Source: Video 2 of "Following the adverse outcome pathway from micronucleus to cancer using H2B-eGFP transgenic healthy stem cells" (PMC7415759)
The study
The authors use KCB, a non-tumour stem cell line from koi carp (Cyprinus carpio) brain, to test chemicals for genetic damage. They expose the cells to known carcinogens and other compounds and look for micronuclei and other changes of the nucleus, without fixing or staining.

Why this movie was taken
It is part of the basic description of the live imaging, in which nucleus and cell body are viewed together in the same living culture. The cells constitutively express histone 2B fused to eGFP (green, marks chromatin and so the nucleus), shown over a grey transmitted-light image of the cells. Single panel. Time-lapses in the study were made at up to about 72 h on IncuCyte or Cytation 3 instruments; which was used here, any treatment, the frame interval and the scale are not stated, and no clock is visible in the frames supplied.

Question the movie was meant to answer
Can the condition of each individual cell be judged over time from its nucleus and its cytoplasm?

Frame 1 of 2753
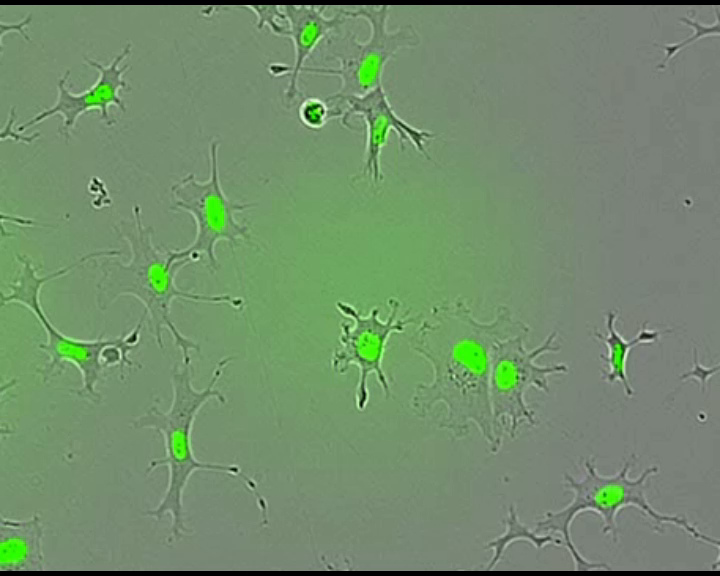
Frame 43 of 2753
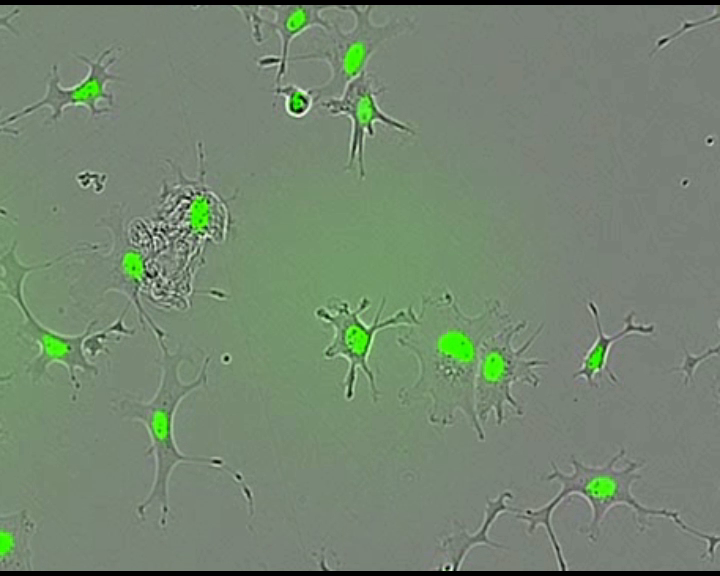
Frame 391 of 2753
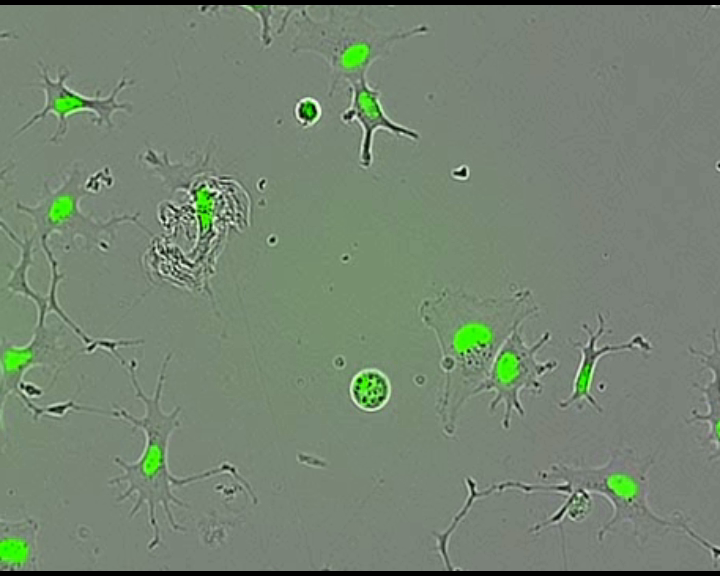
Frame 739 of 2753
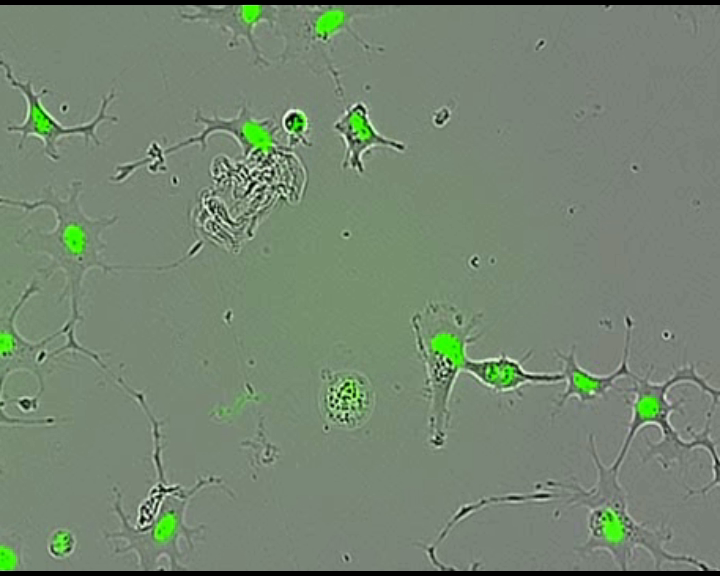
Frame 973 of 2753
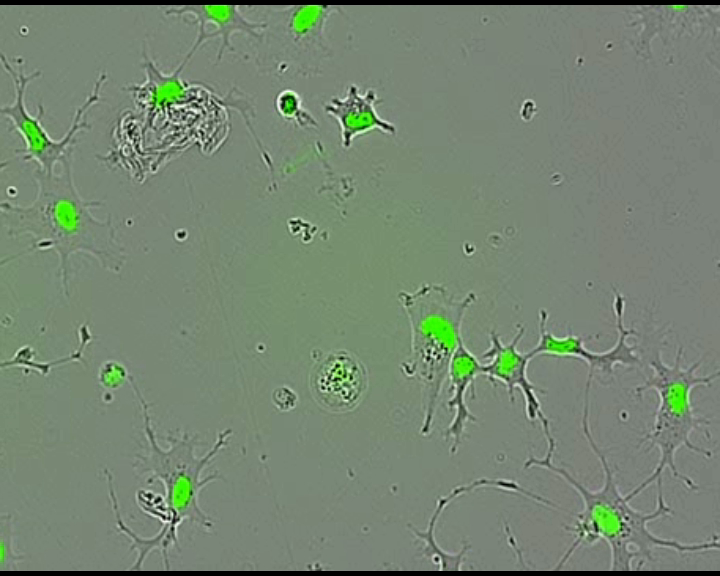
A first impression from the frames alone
A long-rounded, dying-looking cell recovers and flattens after neighbours contact it. The cell is small, round and refractile with patchy H2B and does not spread for about 1700 frames. A neighbour's cord reaches it from about 1333, it comes to lie against the upper cell by 1492, and a migrating daughter arrives by about 1649. By 1806 it has flattened into the chain, with an evener oval nucleus. Recovery after contact suggests that adhesion or survival signals from neighbours allowed spreading, or that the cell was dormant and poorly attached. One case cannot separate contact from coincidence. A snapshot would have scored it as dead.

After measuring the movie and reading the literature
A long-rounded living cell spreads among its neighbours
One fish brain cell stayed balled up for more than half of the movie but kept poking out protrusions, then settled against its neighbours and flattened; it was probably poorly attached rather than dying, and this single case cannot show that touching neighbours caused the change.

What cannot be tested comes first: these movies hold one cell that re-spread, no adhesion block and no death reporter, so no cause is shown.

The observation itself is real. The rounded cell of the upper cluster and the flat cell in the later chain are one cell, although the tracker missed 15 positions between 1461 and 1661 and those frames rest on the eye. Its nuclear area stays near 230-290 px for some 1300 frames and reaches about 500 px by 1825. Its bright rim falls from above 200 to about 125. Two dead-looking bodies in the same frames keep steady rims, so focus and display did not cause this.

The cell does not look dying. It puts out changing protrusions from its first frames and long spikes from about 541, though the pixel count of protrusions does not separate it from a dead-looking cell in the early frames. The two bodies that do look dead, one beaded and one fading, never spread. That it was poorly attached is inference.

Contact did not begin at 1333. The cell lay beside a neighbour's process at frame 1 and against the ruffled cell at about 761-861 without spreading, so spreading followed 1 of 3 contact episodes. Flattening has two steps: the rim dims at about 1400-1475 as the cell docks on the flat upper cell, and the nucleus enlarges only from about 1675, after another cell has come beside it. A second rounded cell, in Video 1, overlapped a flat cell and stayed round while visible.

A new measurement cuts both ways. Of the two daughters next to it, one enlarges and loses its rim in the same window as this cell (285 to 410 px), the other does not. A change shared by part of the cluster is therefore as likely as an effect of contact. Because the relaxing daughter was joining the chain at that time, contact is not excluded. I hold the two at about 45% each.

The paper uses the video to contrast fragmented nuclei with healthy cytoplasm. Re-spreading was not found in the passages read, in any of the four figures, or in the supplement text read. Reversible rounding of viable cells is known (PMC10165398), as is a neighbour effect on shape on soft gels (PMC2711623). Recovery from apoptosis has no support here. What remains is one example: roundness in a single image would have misjudged this cell, its behaviour over time would not.

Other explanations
1. Recovery by its own clock or a change shared by the cluster, contact coincident (about 45%). For: daughter A, compact until about 1700, goes 285 to 410 px and halo 208 to 147 in the same window, 1700-1899; protrusions rise from about 541. Against: daughter B does not change (area 392-430, halo 174-182), so 2 of 3 compact cells of the cluster relaxed, and both did so as the chain closed, which contact would also predict.
2. Recovery from apoptosis (anastasis; about 4%). For: small, refractile, patchy green. Against: no fragmentation into beads; the two bodies that look dead, a large one from about 401 and a small one from about 816, did not re-spread, 0 of 2. Untested: no caspase or viability signal.
3. Prolonged mitotic arrest with slippage (about 5%). For: round, refractile, patchy chromatin, then one larger nucleus. Against: no metaphase plate in the frames viewed; the neighbouring mitosis takes about 30 frames from rounding (1231) to two daughters (1261); long protrusions are unusual in mitosis. Treatment and history before frame 1 unknown.
4. Identity swap or artefact (under 2%). Against: tracking and sheets, steady controls. For: 15 positions lost near the bright neighbour.
5. Pulled flat by traction in the chain: a form of the best explanation, not separable from adhesion signalling here.

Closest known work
Nearest: PMC10165398 (opened in passages): interphase HeLa cells round after partial de-adhesion, stay viable for long periods in suspension and can re-spread. Same: reversible rounding without death. Differs: enzymatic detachment, no neighbour effect. Left as new: only one untreated-by-enzyme example in a fish stem cell line, round for about 1,700 frames, flattening in a chain of cells.
PMC2711623 (opened in passages): cells round when sparse on soft gels keep their stiffness-dependent shape unless very close or in molecular contact. Differs: soft gels, populations.
PMC10104879 (opened in passages): mitotic cells weaken matrix adhesion and strengthen adhesion to neighbours. Differs: mitotic, force measurements.
PMC6170572 (opened in passages): review of anastasis after washing out a death stimulus. Differs: death markers shown there, none here.
PMC4786774 (abstract only): cadherin-11 promotes cell-substrate adhesion; a possible mechanism, untested.

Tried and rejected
Simple nearest-blob tracking merged with the upper nucleus after about 1400; replaced by watershed. Template search for refractile round cells found this cell at 0.74-0.84 up to 1351 but gave many 0.60-0.76 matches elsewhere, so it was not used for counting. Video 1 registration was weak, so no frames were matched and no hours are claimed. Ring protrusion count does not separate living from dead early on. Nuclear CV did not show evener chromatin. My earlier statement that both daughters relax was wrong: measured, only one does. A focus or display change was tested and rejected.

